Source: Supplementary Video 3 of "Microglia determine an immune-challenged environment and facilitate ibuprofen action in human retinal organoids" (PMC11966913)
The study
The authors add microglia-like cells (iMG), made from human induced pluripotent stem cells, to retinal organoids that were dissociated and plated as a flat culture. They mimic a viral immune challenge with POLY(I:C), which activates toll-like receptor 3, and test the anti-inflammatory drug ibuprofen.

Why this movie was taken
It is one of three live recordings of iMG (untreated, POLY(I:C), POLY(I:C) plus ibuprofen). This culture, at about week 20, received 50 µg/mL POLY(I:C) and 400 µM S(+)-ibuprofen together for 24 h before imaging. Only the iMG carry tdTomato, expressed throughout the cell and shown here in white on black; the retinal cells around them are unlabelled and not visible. Single panel, confocal z-stacks (20× objective, 37 °C), one per minute for 20 min, 20 frames; how each stack was flattened for the movie is not stated. Scale bar 50 µm. No clock is printed.

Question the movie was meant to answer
How do the iMG and their processes behave over 20 min after combined POLY(I:C) and ibuprofen exposure?

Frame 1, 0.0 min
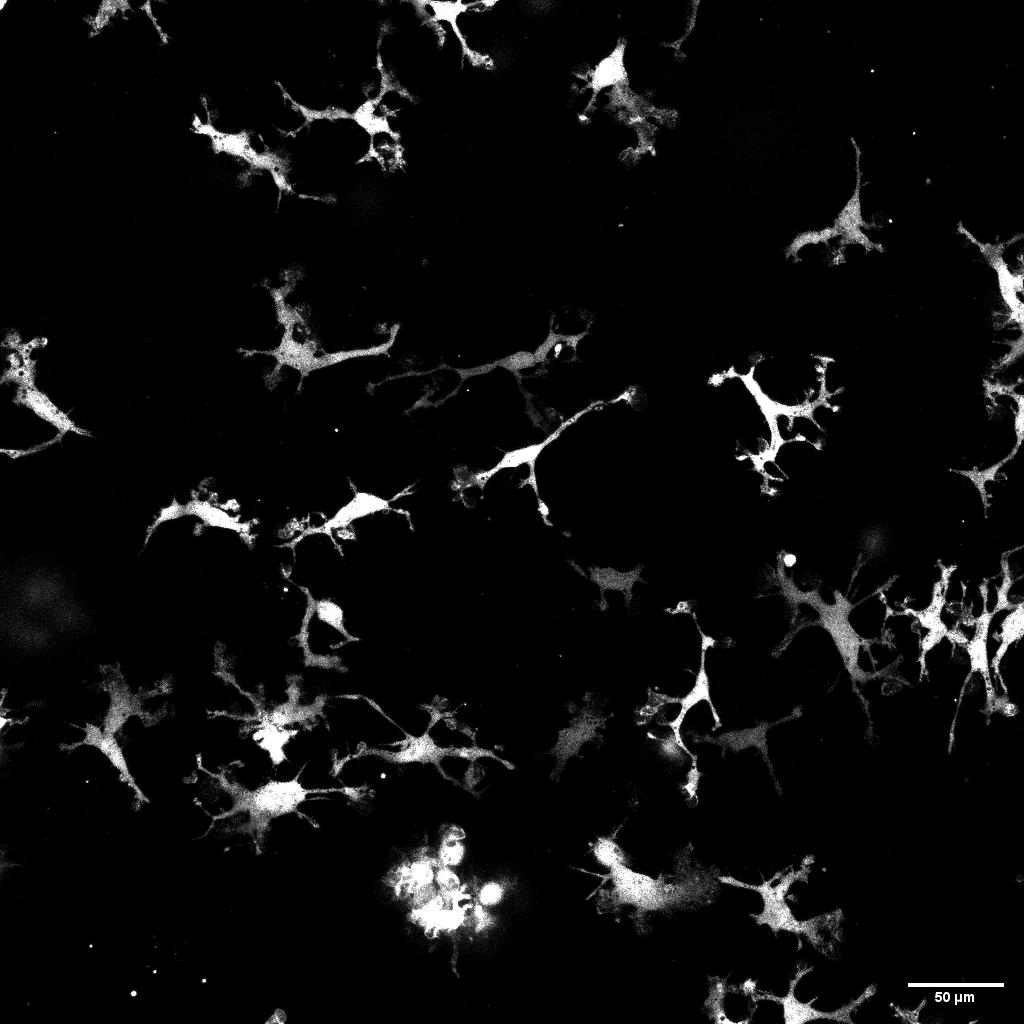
These iMG are the innate immune cells of a plated retinal culture, living among neurons and glia that carry no label, so the dark ground between them probably holds retinal cells rather than empty space. In retina and brain, microglia keep their somata fairly still while actin-driven processes extend, probe neighbours and retract, and P2Y12 and other receptors steer them toward damage. POLY(I:C) mimics viral double-stranded RNA and, through TLR3 in endosomes, drives interferon and NF-κB signalling. It need not round microglia up: mouse primary microglia turned bushy, with short, thick arms, and took up fewer synaptosomes (PMC8129154), while human iPSC-derived microglia became elongated and polarised (PMC12607375). Ibuprofen blocks cyclooxygenases and so cuts prostaglandin synthesis. The movie tests how motile the cells are after 24 h of both.

At the start most iMG are branched, with a compact or elongated soma and a few arms, some longer than 50 µm, and they are spaced across the culture. Many arms end in frilly, ruffle-like sheets, suggesting active actin remodelling, and tdTomato-free holes ringed by cytoplasm are probably vacuoles, macropinosomes or phagocytic cups. One tight clump holds bright, rounded bodies, perhaps iMG gathered around debris or dying cells. Brightness differs from cell to cell, probably through expression, thickness or depth, so it does not report activation. A single frame cannot separate drug effects from baseline shape.

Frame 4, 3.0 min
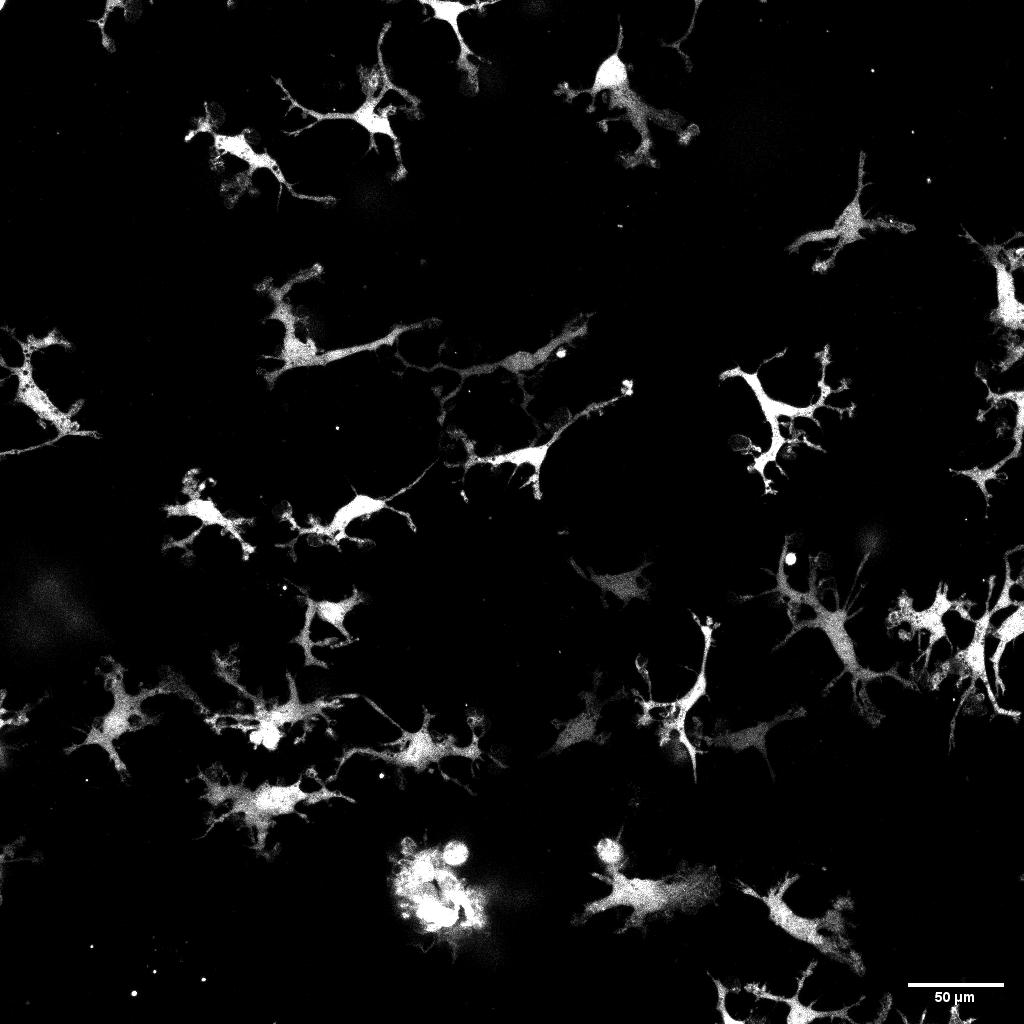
The iMG are surveying actively: they redistribute their arms within minutes while most somata hold their places, so 24 h of POLY(I:C) plus ibuprofen has not immobilised them. Extension and withdrawal run side by side, even within one cell. A branched iMG in the upper half pushes one arm out by roughly 20 µm, while its long-armed neighbour pulls in a beaded lower branch. Another cell drops its arm on one side and lengthens on the other, perhaps the start of a shift in position. Such speed probably reflects actin assembly at the tips and actomyosin contraction during withdrawal.

Ruffled, cup-like tips form and vanish between minutes, which fits membrane sampling or macropinocytosis, though no cargo uptake is visible. One iMG sends a broad arm to its neighbour and appears to touch it by 3 min, but flattened stacks cannot prove contact. In the clump, one rounded body at the edge is lost from view, either drawn in or out of focus.

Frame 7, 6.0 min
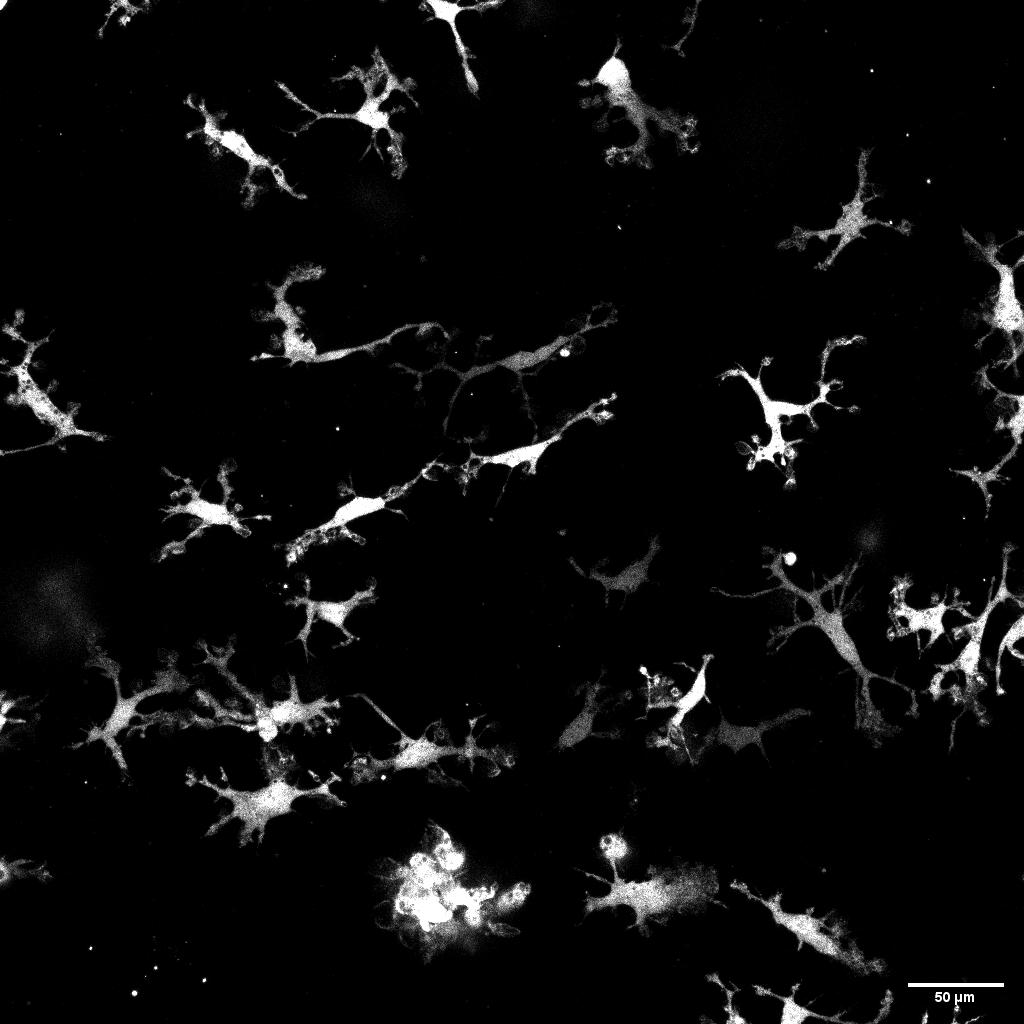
The iMG keep remodelling quickly while most somata stay put. One bright cell in the lower half withdraws its long upright arm by about 20 µm, spread over all three minutes, and pulls in its opposite tail by roughly 10 µm in the first minute, while ruffles with tdTomato-free centres grow on its side. Such steady shortening suggests actomyosin pulling on an arm whose tip has lost its hold. A neighbour to its left converts a slender arm into a broad, ruffled sheet by 5 min, with ring-like tips by 6 min, probably through branched actin assembly.

Two elongated cells near the centre bring thin arms together: the lower-left one's straight arm comes within a few micrometres of its neighbour at 4 min, and their beaded tips appear to meet by 5–6 min. An iMG near the bottom is less settled, and its soma glides forward by roughly 10 µm.

The clump now clearly includes living, motile iMG: a separate-looking lobe appears beside it at 4 min, seems joined by 5 min, and frilly sheets spread from its edge by 6 min. The lobe may be an arm whose base lay out of focus, or a cell coming in. Nearby, a rounded body on a stalk develops dark holes, consistent with vacuoles or macropinosomes, though unlabelled cargo would look the same.

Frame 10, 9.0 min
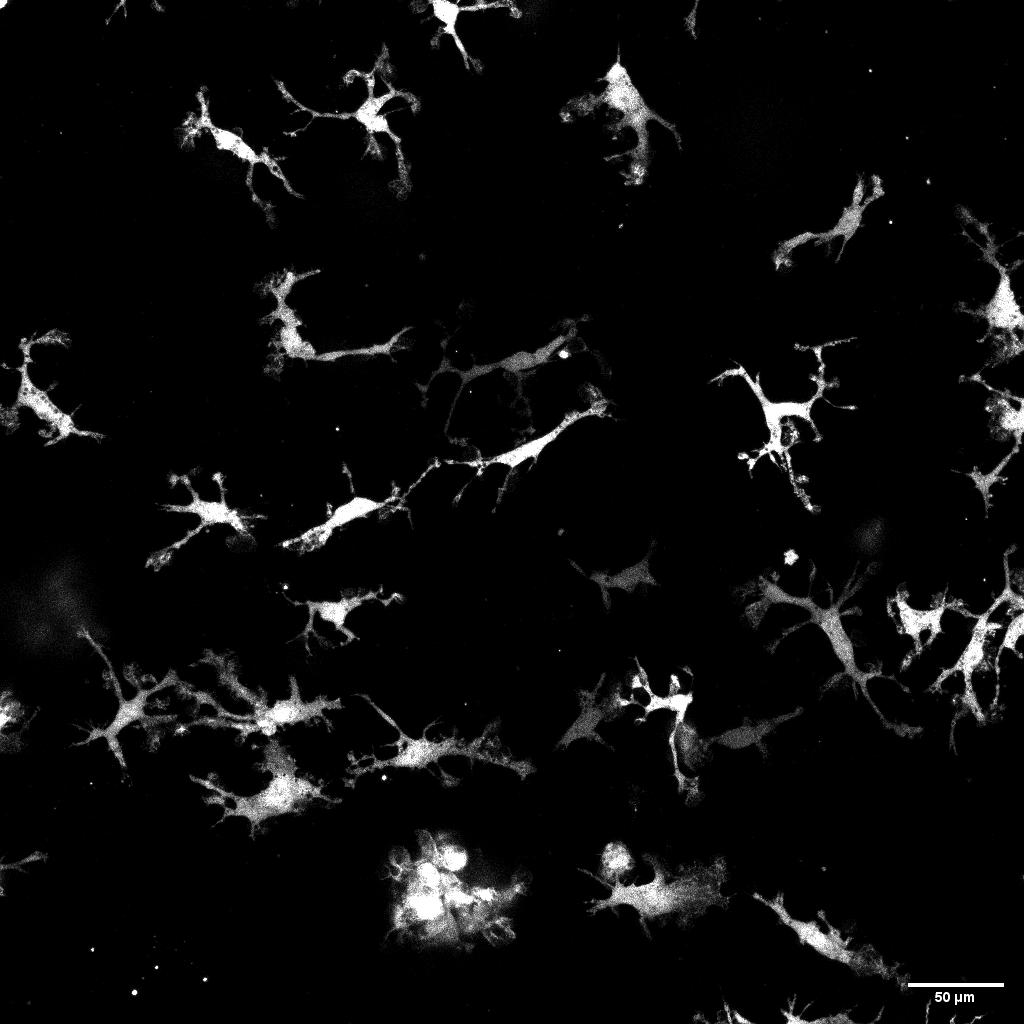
Individual iMG now change polarity, and some shift their cell bodies. The bright cell that withdrew its upright arm moves its main mass roughly 10 µm toward the dim neighbour it had been ruffling toward. It sprouts several short arms and lengthens its lower one by about 20 µm by 9 min, so the earlier withdrawal was part of a repolarisation, not a collapse. The iMG near the bottom moves tail and front together by about 10 µm, so it migrates over a short range and does more than survey.

Elsewhere, a four-armed cell at upper right loses one side arm, shortens its upper arm and becomes elongated. The branched upper-half iMG that pushed out an arm earlier now retracts that arm's tip by about 20 µm from the dim neighbour, so one arm can grow and shrink within minutes. Competition for a limited actin and membrane supply probably links such gains and losses. The two elongated central cells, by contrast, keep their arm tips together.

The stalked, vacuole-bearing body settles closer to its soma. A small, seemingly detached body turns from smooth to lobed between 7 and 8 min, perhaps blebbing debris or the tip of an out-of-focus process.

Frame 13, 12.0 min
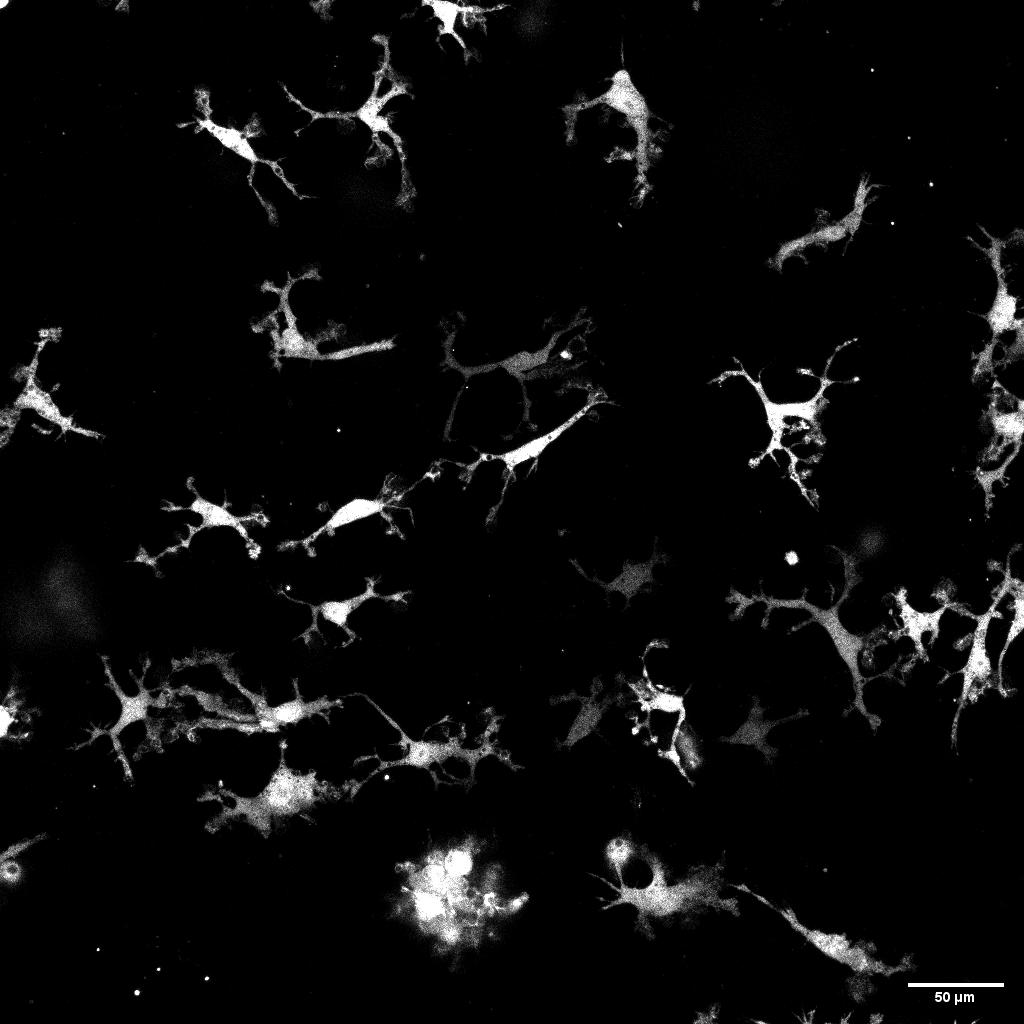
A second iMG starts to migrate, so whole-cell movement is not limited to one cell. The four-armed cell at upper right, now stretched along one axis, carries its soma roughly 12 µm into its leading arm between 9 and 12 min. The migrating iMG near the bottom shifts its soma further while its thin rear arm, drawn forward earlier, grows back by about 10 µm toward the broad cell, so this tail protrudes as well as trails.

Several iMG exchange broad ruffled sheets for thinner arms, as actin assembly probably becomes concentrated at a few tips. The cell above the clump splits its fringed side into separate branches. A right-hand cell narrows its frilly upper arm and withdraws its lower arm by roughly 20 µm while raising a new ruffle on its flank. At lower left, a broad iMG sends out a ruffled process that appears to meet the next cell's arm by 12 min.

The cell bearing the stalked body raises a broad second arm beside the stalk. By 12 min the two frame a round dark space about 15 µm across, perhaps a cup around an unlabelled cell. The body's several small holes give way to one larger hole, but it already showed such a hole at 6–7 min, so opening and closing of cups fits as well as fusion. The small detached body becomes smooth again, so its lobing was not progressive fragmentation.

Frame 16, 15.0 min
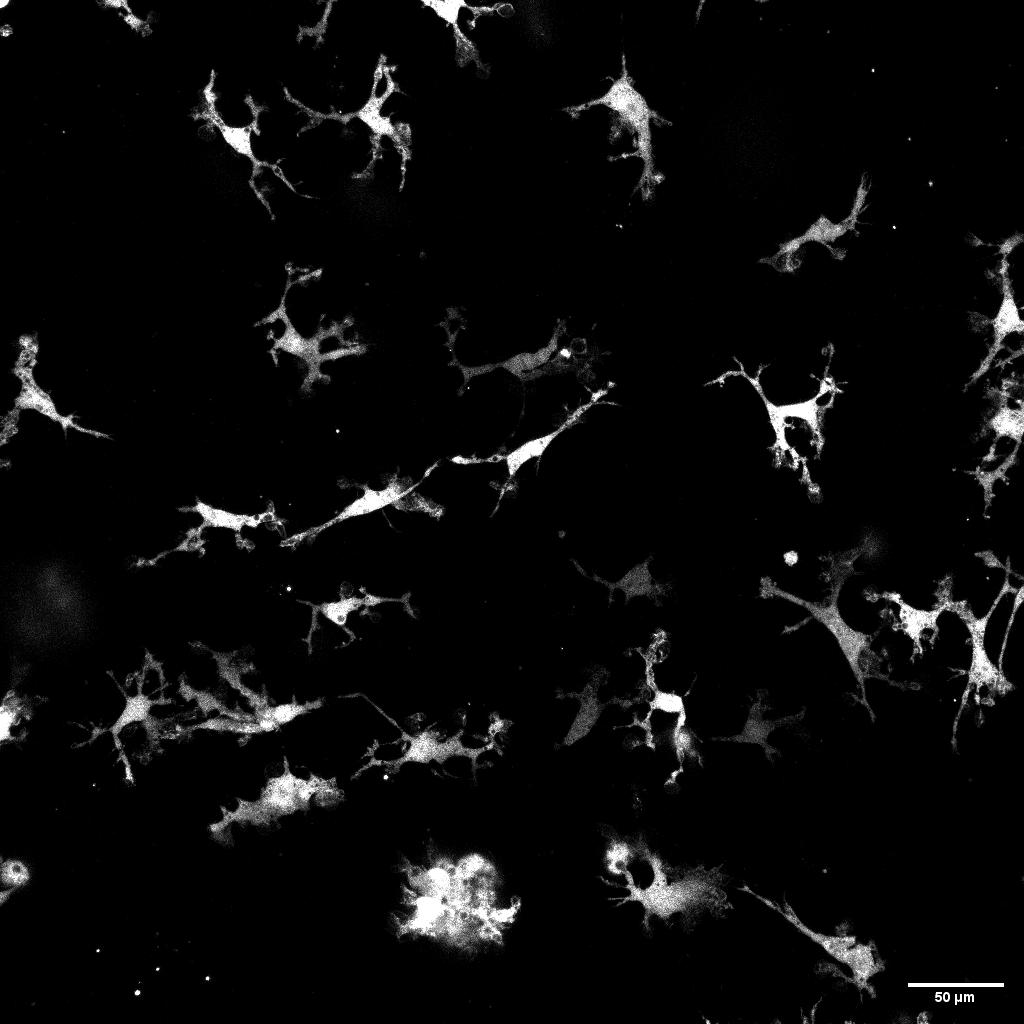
Some iMG now release neighbours they had reached. The broad lower-left cell draws back the ruffled edge that had appeared to meet its neighbour's arm, leaving a clear gap by 15 min, so that contact looks like a brief probe. The two elongated cells near the centre had kept their arm tips together for about nine minutes; a gap of roughly 5 µm opens between them at 14–15 min, as the lower-left cell throws a broad ruffle from the base of its arm. That contact was much longer-lived, although flattened stacks cannot prove membrane touch.

Withdrawal is prominent: a dim iMG loses one long lower arm from view, while its other thins to a thread that still reaches the bright elongated cell. A right-hand cell pulls in its branched left arm by about 17 µm. Another shortens one thick arm while sprouting branches beside it, probably reusing actin and membrane locally.

The migrating iMG near the bottom gathers its soma forward as its front shortens and its trailing arm persists, suggesting contraction toward the front. The upper-right migrating cell advances by about another 5 µm. A small branched cell gains a round tdTomato-free hole in its soma, absent at 14 min and present at 15 min, perhaps a macropinosome or phagosome; its contents are invisible.

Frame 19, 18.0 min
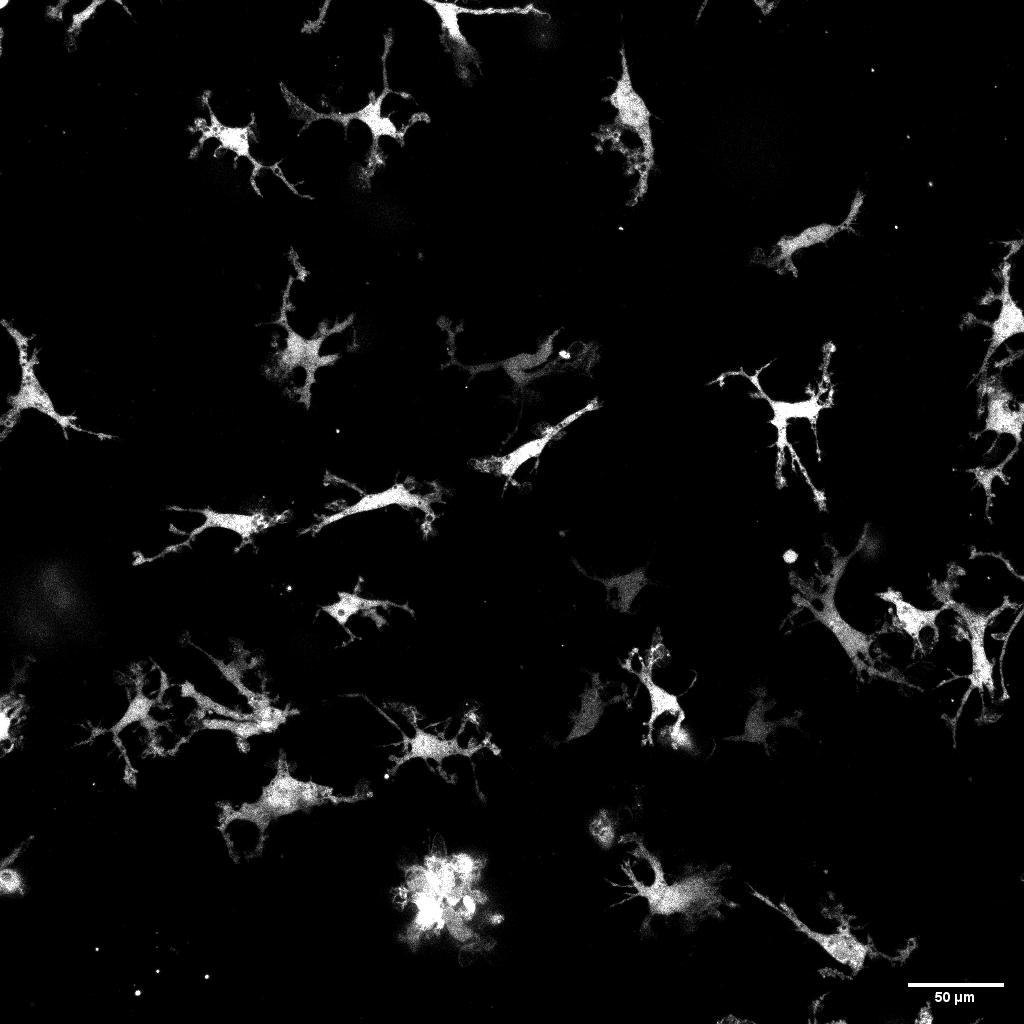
The iMG keep trading arms without any overall loss of motility, while contacts range from brief to lasting. The two elongated central cells now separate fully: their small gap widens to more than 15 µm by 16 min, and the lower-left cell's thin arm is gone by 17 min while broad ruffles replace it. The dim cell's thread beside them still reaches toward the bright elongated cell, so release is selective. The iMG above and left of the clump extends a narrow arm by about 15 µm, and its opposite edge opens into an arch around a dark space, perhaps a large cup or sheet spreading around an unlabelled cell.

The migrating iMG near the bottom raises a new front arm of over 20 µm while its soma stops advancing and its tail stays put, as in stepwise protrude-then-pull migration. The upper-right cell instead keeps moving, its soma gaining roughly 7 µm. The stalked body moves away from its soma and looks separate by 18 min, possibly shed, though a thin or out-of-focus bridge may remain; the stalk stays behind as a fine process.

The round hole in the small branched cell persists through all three minutes, so it is more likely an internal vacuole or phagosome than a passing ruffle.

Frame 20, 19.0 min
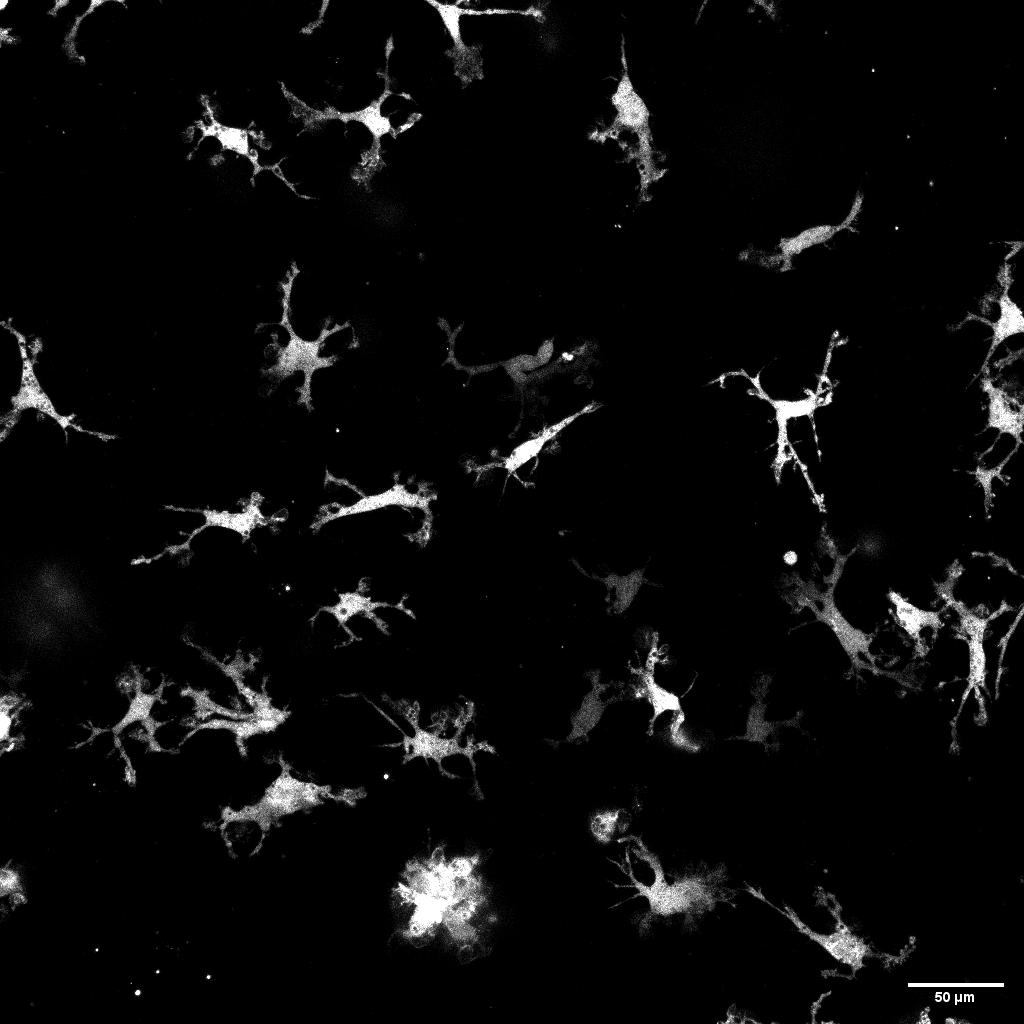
The iMG end the recording still remodelling fast, with no sign of tiring or of a general rounding-up. In this last minute the dim, broad-armed cell on the right sends up a new ruffled process by roughly 10 µm, close to the tip of its bright branched neighbour's lower arm, as another arm beside it shortens. The many-armed cell above the clump loses its short lower-left arm, sprouts a fine spike nearby and gathers its upper fringe into ring-bearing ruffles, again suggesting locally redirected actin assembly.

The stalked body spreads a thin, hollow lobe and lies nearer the arm tip, which makes inert shed debris less likely; it may still be attached or be a separate living cell. The small cell's round hole persists, supporting an internal vacuole.

Motility therefore survives POLY(I:C) plus ibuprofen, but only the companion recordings can show whether ibuprofen altered it.

